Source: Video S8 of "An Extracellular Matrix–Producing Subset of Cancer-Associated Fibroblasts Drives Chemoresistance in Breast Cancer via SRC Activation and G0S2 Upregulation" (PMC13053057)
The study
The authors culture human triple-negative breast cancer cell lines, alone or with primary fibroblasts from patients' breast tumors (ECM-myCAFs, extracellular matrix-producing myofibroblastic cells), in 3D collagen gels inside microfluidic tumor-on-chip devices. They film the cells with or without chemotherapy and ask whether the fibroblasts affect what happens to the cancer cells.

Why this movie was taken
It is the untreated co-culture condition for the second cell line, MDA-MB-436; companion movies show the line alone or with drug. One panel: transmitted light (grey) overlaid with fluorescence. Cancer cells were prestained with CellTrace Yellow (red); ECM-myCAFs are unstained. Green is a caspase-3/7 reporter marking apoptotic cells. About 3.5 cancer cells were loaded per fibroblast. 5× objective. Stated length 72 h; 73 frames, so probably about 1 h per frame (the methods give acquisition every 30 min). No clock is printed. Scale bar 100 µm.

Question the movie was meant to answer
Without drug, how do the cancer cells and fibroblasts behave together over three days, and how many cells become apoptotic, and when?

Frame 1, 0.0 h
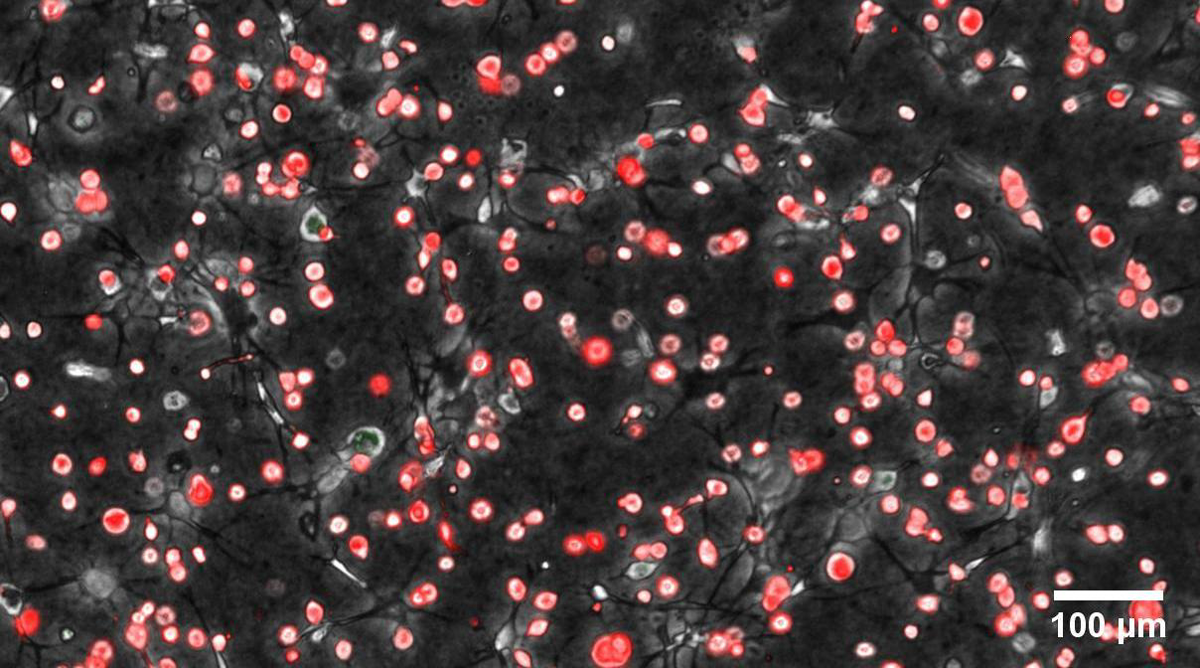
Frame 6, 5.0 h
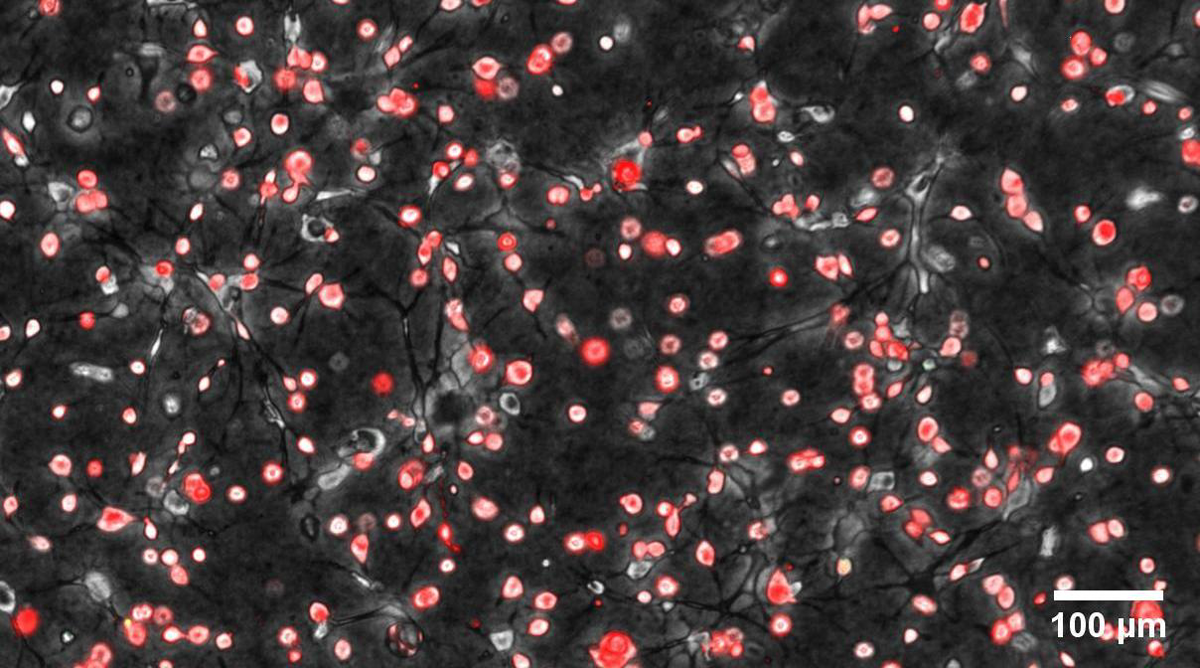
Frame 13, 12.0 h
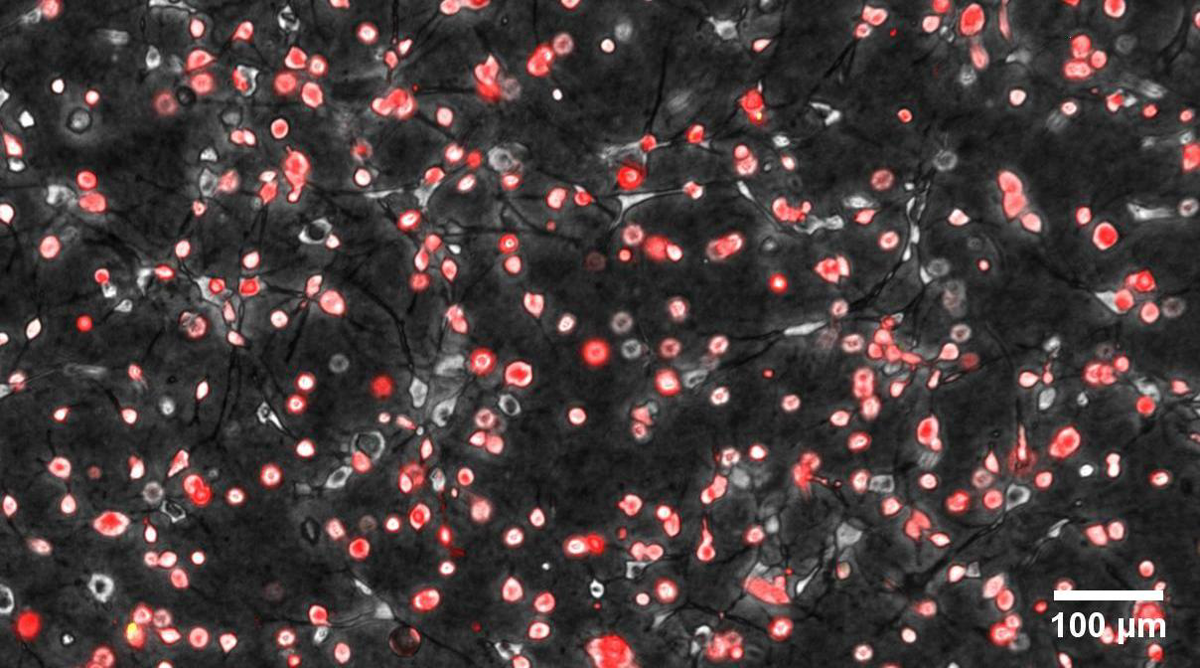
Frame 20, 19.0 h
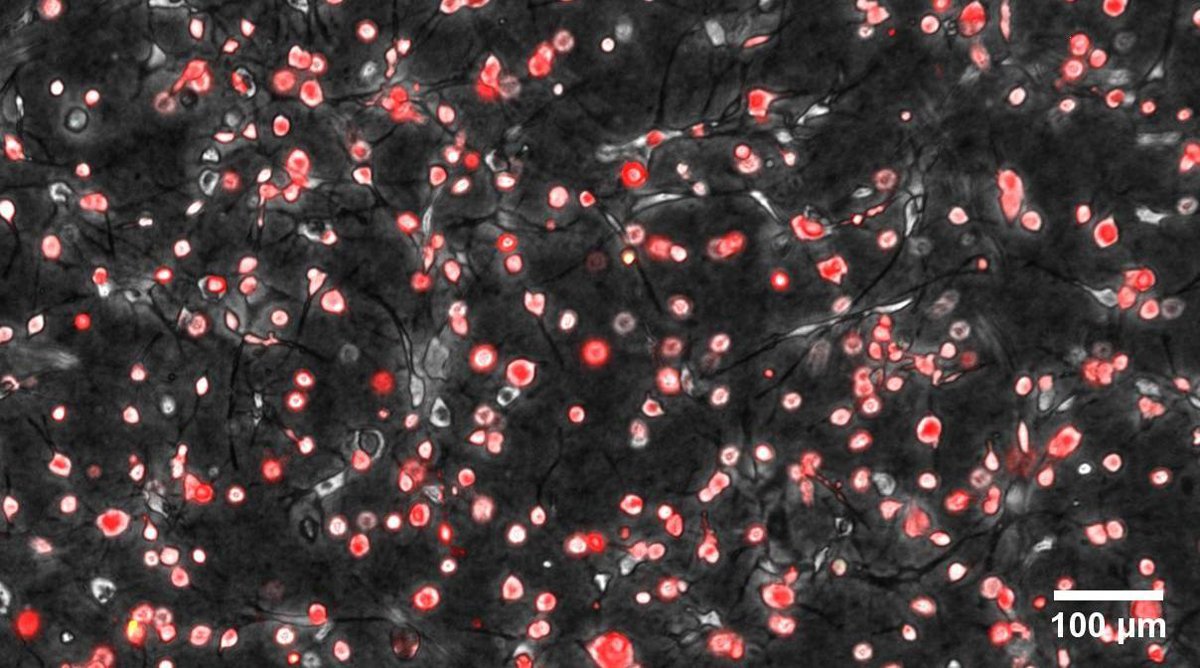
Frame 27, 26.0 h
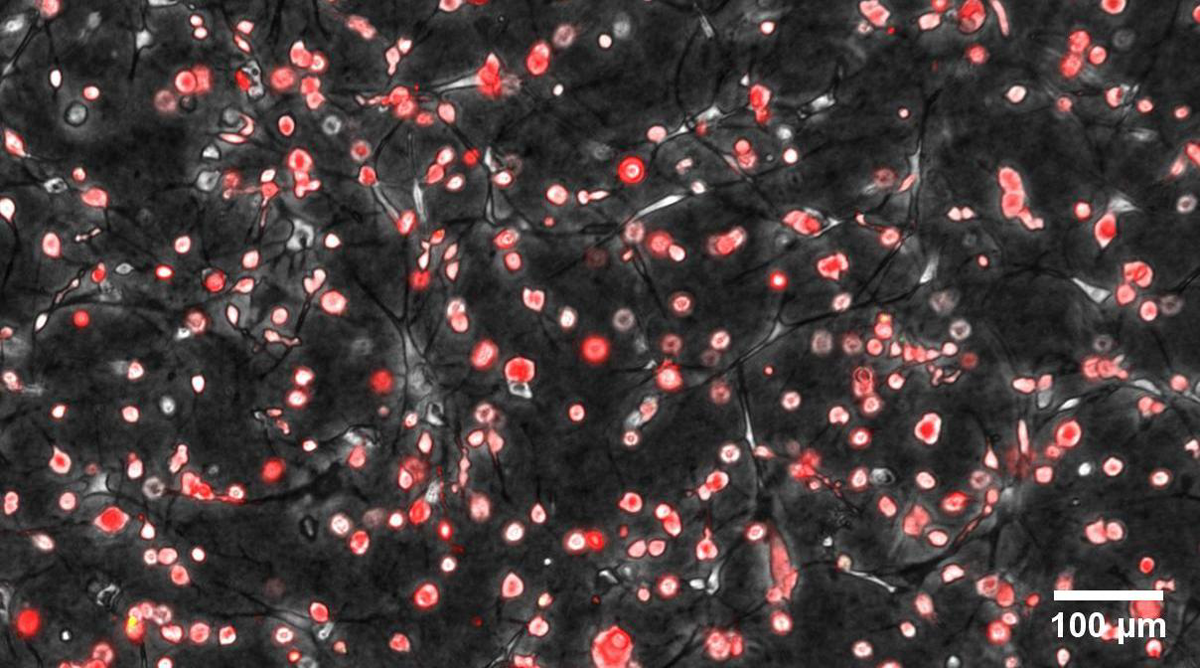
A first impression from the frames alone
A ring-shaped, vacuole-like unstained cell with an early caspase-channel signal apparently reopens into a spread fibroblast sheet. Seen: at 0 h this unstained cell is a bright rim around a round interior that carries weak caspase-channel signal. The signal is gone by about 2-3 h, but the rim and dark round interior persist to about 16 h. The interior turns grainy and irregular at 18-20 h and shrinks to a slit at 22 h. A spreading star-shaped sheet then occupies the same place at 24-28 h. The earlier notes treat the weak signal and the sheet as unrelated. Inference: one fibroblast may have carried a large vacuole or engulfed body, resolved it in about a day and only then spread. Alternatives are recovery from brief caspase activity, slow attachment after loading, or a second fibroblast moving in. A second ring-shaped cell with early signal lies farther down on the left.

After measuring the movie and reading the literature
Some tumor fibroblasts become hollow rings, then respread
In 3D gels, 4 of 7 followed unstained cells, most likely tumor fibroblasts, opened from a ring with a dark centre into a spread shape, and the brief green glow in two of the rings is more likely fading background fluorescence than near-death and recovery.

What could not be tested comes first. There are no z-stacks, no fluid or membrane label and no unclipped green channel, so whether the dark middle is a vacuole, and what the green light is, remain inferences.

What is seen is real. An unstained cell left of centre starts as a bright ring around a dark round middle with a faint green fill. Hourly frames follow it: a ring to 15 h, a grainy middle at 16-17 h, several small dark compartments at 18-20 h, a flattened body with a slit at 21-22 h. A diffuse dark middle returns at 23-26 h before a uniform star at 27-31 h. It then stretches and crawls away. So it lives, and is most likely a fibroblast. The step from frame 21 to 22 is large, so replacement by another cell is unlikely rather than impossible.

It is not a one-off. Of seven cells followed in two movies, chosen by eye, four opened from ring to spread. Two made a full flat-ring-flat cycle in this movie and one in the doxorubicin co-culture went ring-flat-ring. Three did not reopen: one deformed around a cancer cell, one became a crescent, one stayed a ring. Break-up into small compartments was seen in one of seven. Rings also occur in fibroblasts alone and essentially not in cancer cells alone. Because three cells were flat before becoming rings, slow attachment after loading is not a general cause.

The green signal is probably not caspase activity followed by rescue. In both ring cells it starts equal (27.3, 27.8) and fades within hours; in fibroblast-only movie S13 the whole field's green fades over the same frames. A later ring measured 0. Against this, the ring signals fade more slowly than the S13 background, B keeps a trace, this movie's background is clipped to zero, and a spindle-shaped cell was also briefly green. Brief caspase activity is therefore unlikely, not excluded. An engulfed body is possible, especially in B.

A closed fluid compartment is the favoured reading at about 55%; an open cup or doughnut around gel is the main rival.

The paper's text and Figures 2, 3, 4 and S2 do not report the rings. The nearest paper opened, PMC11542918, shows a giant vacuole in detached mammary epithelial cells that breaks up as they reattach. Left as new is a spontaneous, similar-looking cycle in untreated fibroblast-like cells in collagen. A fluid dextran, membrane label and confocal stacks through one ring cycle would decide.

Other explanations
1. Open cup, doughnut or lens effect around gel, about 30%. For: background-like centre, widefield 5x. Against: interior green in A and B, several compartments in A.
2. Engulfed body, about 15% for A, higher for B (paler inclusion). For: green content, fragmentation. Against: C, D, E ring from flat cells with no visible meal; the attached cancer cell stays intact.
3. Brief caspase activity with recovery, about 8-10%. For: reporter channel, cell lives, a spindle cell also green then not. Against: green in the dark centre; fades in step in two cells; C rings with no green. Not excluded.
4. Another fibroblast replaces the ring, about 10%. For: big step at frame 21-22. Against: hourly overlap, same change in other cells.
5. Slow attachment after loading, about 5% as a general cause: C, D, E were flat first. For A alone it is less firmly excluded because A is a ring from frame 1.
6. Mitotic rounding, about 3%: rings last about ten hours or more.

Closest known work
PMC11542918 (passages opened): giant unilocular vacuole in suspended mammary epithelial cells after F-actin disruption; on reattachment it breaks into smaller vacuoles which disappear as cells regain adherent shape. Same: one giant compartment, break-up, respreading, survival. Different: drug-induced, detached, epithelial; tested cell types from other tissues did not do it. Left as new: untreated fibroblast-like cells in collagen doing this spontaneously, with return to a ring; whether it is a vacuole is not shown.
Seen as search abstracts, not opened: PMC7948989 (macropinocytic vacuoles in surviving senescent cells), PMC4329815 (methuosis), PMC5342458 (vacuolization in death and survival), PMC6695441 (phagocytosis by normal tissue cells), PMC6170572 and PMC9942801 (survival after caspase activation). Five searches of titles and abstracts found no report of this cycle in cancer-associated fibroblasts.

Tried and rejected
Automated ring detector: finds A and B as top scores at frame 1, but also false hits, so counts at frames 1, 13, 25, 37 (S8 4,6,3,1; S13 5,9,3,2; S12 3,2,7,3; S10 4,1,2,1; S7 0,0,1,1; S3 0,0,0,0) are only a guide and no rate is claimed. Frame differences show no repeated frames. Looking for the background fade inside S8 failed: median green excess is 0 from frame 1. Statement that early fading green occurs only in A and B was dropped: two more blobs, one a spindle cell, fade too.

